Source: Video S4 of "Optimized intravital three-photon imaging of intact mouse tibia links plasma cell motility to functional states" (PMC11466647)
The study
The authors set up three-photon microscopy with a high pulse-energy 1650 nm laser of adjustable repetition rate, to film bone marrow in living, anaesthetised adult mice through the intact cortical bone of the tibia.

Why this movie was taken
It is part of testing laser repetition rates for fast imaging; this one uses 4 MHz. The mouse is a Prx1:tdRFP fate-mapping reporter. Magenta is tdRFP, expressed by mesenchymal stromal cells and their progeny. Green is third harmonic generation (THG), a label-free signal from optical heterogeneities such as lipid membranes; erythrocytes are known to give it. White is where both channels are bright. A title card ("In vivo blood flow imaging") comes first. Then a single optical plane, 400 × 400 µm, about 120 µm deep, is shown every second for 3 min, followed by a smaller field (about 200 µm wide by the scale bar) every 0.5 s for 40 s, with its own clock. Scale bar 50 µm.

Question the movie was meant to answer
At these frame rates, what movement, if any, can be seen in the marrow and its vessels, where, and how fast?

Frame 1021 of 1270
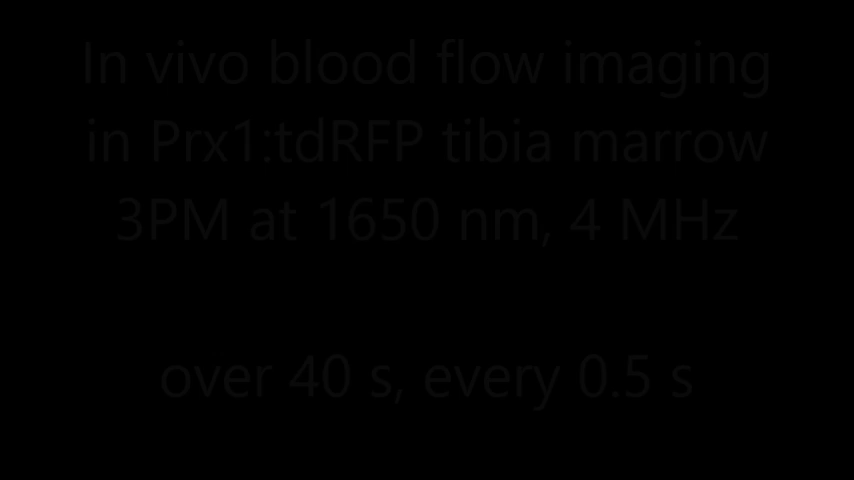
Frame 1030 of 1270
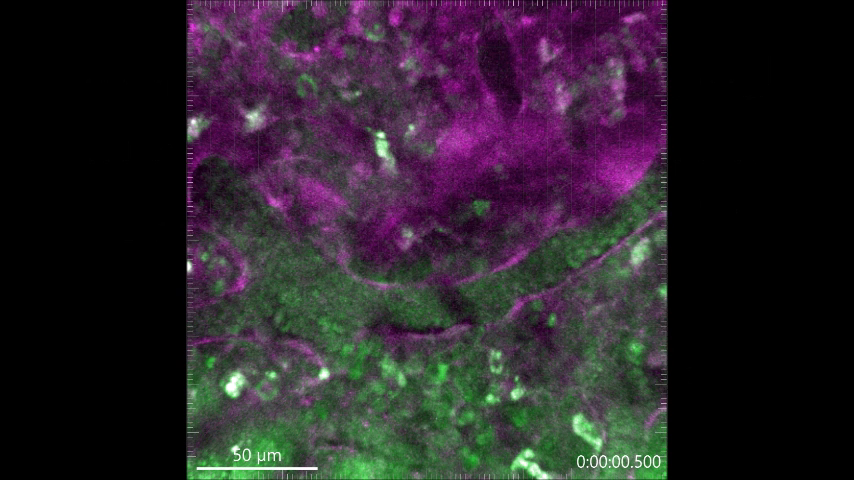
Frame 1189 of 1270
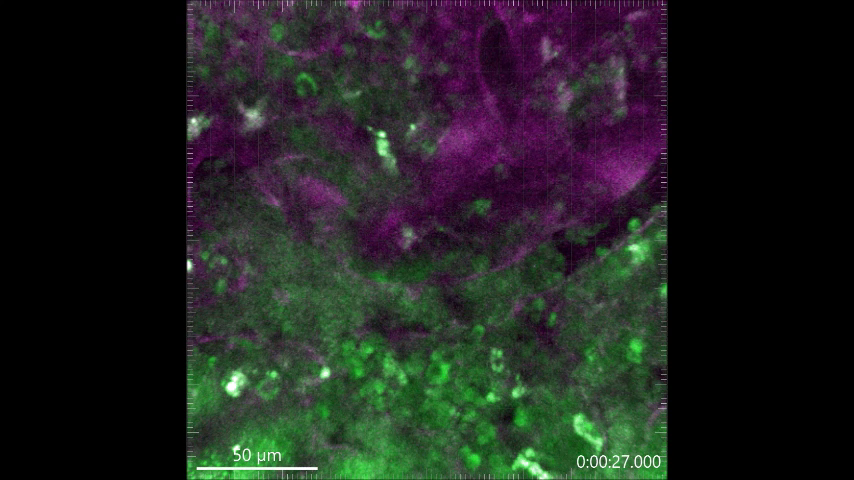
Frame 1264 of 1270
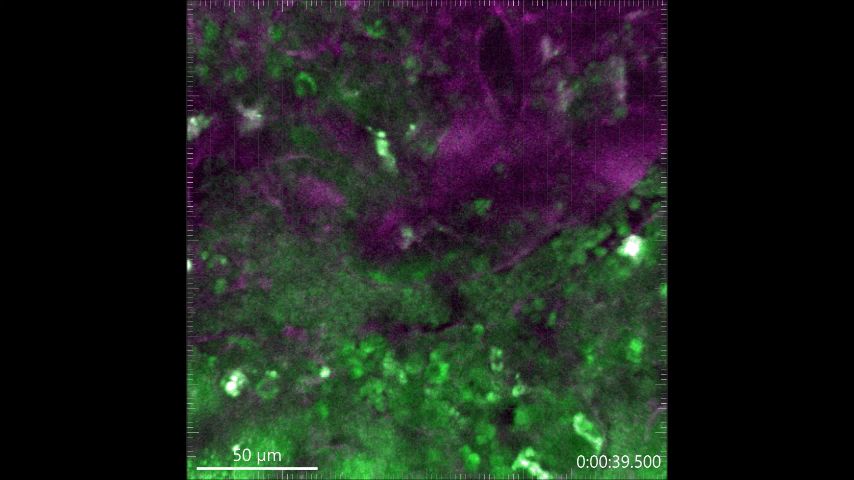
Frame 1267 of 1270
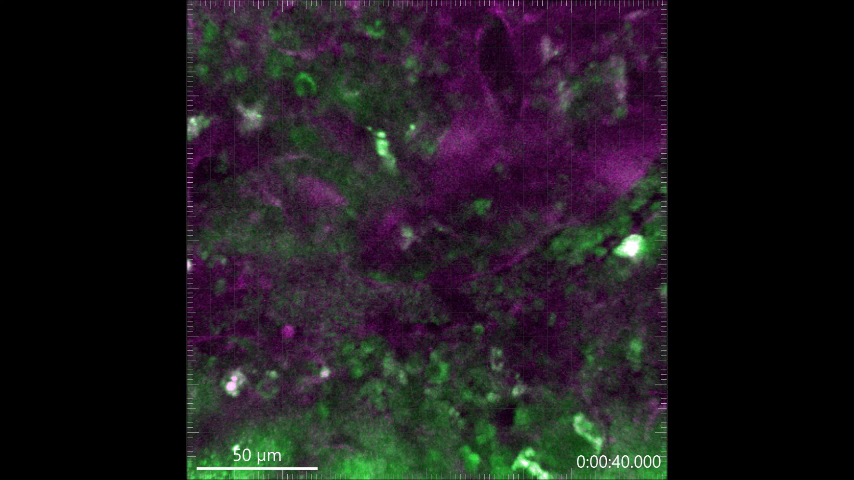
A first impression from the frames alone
Cell arrest and loss of packed blood coincide in place and time with the brightening of the neighbouring cell. Two small THG bodies settle against the wall from about 23-25 s, the arm loses its packed erythrocytes at 24-25 s, and flow stays disturbed, all within roughly 10-20 µm of the cell that is brightening. A short gap at about 2-4 s and similar gaps in the wide-field series show that emptying also occurs without obvious brightening, so coincidence is possible. Inference: local light injury could activate endothelium or platelets and cause adhesion and stalling; conversely, stalled blood could absorb heat and affect the cell. Known from other work: focused laser injury of vessel walls triggers platelet and leukocyte adhesion. This matters because apparent physiological intermittency could be partly caused by imaging.

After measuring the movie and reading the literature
Marrow vessel empties beside a brightening cell
In one living mouse tibia a small marrow vessel lost its red cells for about seven seconds, with two bodies held at its wall, seven seconds after the neighbouring cell began to brighten as laser-damaged cells do; this was a single event, vessels also empty without such a cell, and a causal link was not tested.

The deciding tests, a power series, more cells and a platelet or neutrophil label, cannot be run on these files. What follows rests on one cell, one vessel arm and one long gap.

A narrow sinusoid arm crosses the right side of the half-second series, with a granular cell just outside its lower wall. The first reader saw the cell brighten, the arm empty and two bodies settle on the wall. All three are there and are not drift or focus. One corner of the cell leaves its baseline at 17 s in THG and 18.5 s in red and saturates from about 35 s. The arm stays packed until 23.5 s, is at least 80% empty at 26-28 s, and refills by 31.5 s. The bodies, 10 and 13 µm from the hot spot, stay fixed for about six and four seconds and are recognisable at 33-34 s. Stalled blood therefore did not start the brightening.

Whether the brightening caused the stall is open. Against it: the same arm emptied at 2-4 s while the cell was flat; blood returned while brightening accelerated; two other places emptied in the wide series without comparable brightening nearby; and in Video S3 the one hot spot measured at a lumen wall did not empty or stall that lumen. For it: gaps occupied more time after onset than before; the only long gap with fixed bodies came seven seconds after onset; the bodies outlasted the gap; and the S3 lumen is much wider, so a weak control. One S3 vessel even slowed and emptied late, after a magenta patch appeared beside it, although its larger emptying came earlier. Texture in other S4 lumens also changed after 29-34 s, so a wider flow change is possible.

The brightening is best read as early photodamage. The authors describe white two-channel spots and bubbles in Video S5 at 512 mW, presumably microplasma. The passages read do not mention such spots in S3 or S4. Spots that brighten under repeated scanning while blood still flows are already known from mouse brain (PMC4208781).

I put chance overlap at 60%, laser-provoked stalling at 22%, a common cause at 13%. What is new is small: one timed coincidence whose cause is unknown. The practical point is narrower than the first reader's: the later parts of both close-ups contain probable damage (from about 17 s in S4 and 35 s in S3), and flow there should not be taken as undisturbed without a check.

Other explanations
1. Laser injury caused adhesion and stalling (about 22%). For: order 17 then 24 s, distance 10-13 µm, more gaps after onset, bodies outlast reflow. Against: gap before onset, reflow during stronger brightening, S3 hot spot without stall. Fading wall tdRFP is no support: red fell across most of the field (0.6-0.95 of start).
2. Common cause: denser scan, heating, or network-wide slowing (about 13%). For: texture contrast in centre and mid-right lumens also rose after 29-34 s (6 to 8-9); about 4-fold dose rate in the close-up if power was unchanged (close-up power not listed; inference). Against: emptying also in the wide series; other lumens not in stasis.
3. Stalled blood heated and damaged the cell (about 3%). Against: onset 7 s before stasis; the first gap left no brightening.
4. Focus or drift artefact (about 2%). Against: drift below 1 px, static-tissue correlation about 0.95.

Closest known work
Nearest: PMC4208781 (opened). Same: local signal rising under repeated multiphoton scanning as a photodamage marker, in mouse brain in vivo; its Video S1 legend says flowing blood is seen until the final phase while several spots brighten. Differs: two-photon, brain, no timing of flow against a spot.
PMC11466647 (source, opened in part): same white damage at 512 mW with bubbles; no flow link.
PMC5735140 (opened): intravital marrow imaging; passages found do not describe second-scale emptying.
PMC4059650 (abstract only): label-free THG blood flow. PMC3197572, PMC7561146 (abstracts only): deliberate femtosecond-laser injury.
Left as new: one timed coincidence of early damage-like brightening with emptying and wall arrest in marrow, cause unknown, plus damage-like spots in two videos shown as blood-flow examples.

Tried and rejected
Direction of emptying as evidence for a remote cause: withdrawn. On the centreline the right edge darkened at 23.5 s, a point left of the cell at 24.0 s and the point beside it at 24.5 s, where body 1 itself sits; at 0.5 s per frame this is not a clean front. Close-up masks mapped onto the wide series found no gap in the same arm, but the test also missed the visible central dip, so it is not counted either way. Frame-to-frame correlation cannot rank flow speed (0.4-0.8, noisy); it detects only full stasis. A blob at (635,347) rose in green only (1.21x; red 0.97x), and several spots rose up to 1.31x in green alone, so green alone is not a damage marker. Frame 1267 loses green in the lower field and was excluded. THG cannot tell whether the bodies are erythrocytes, platelet clumps or leukocytes.

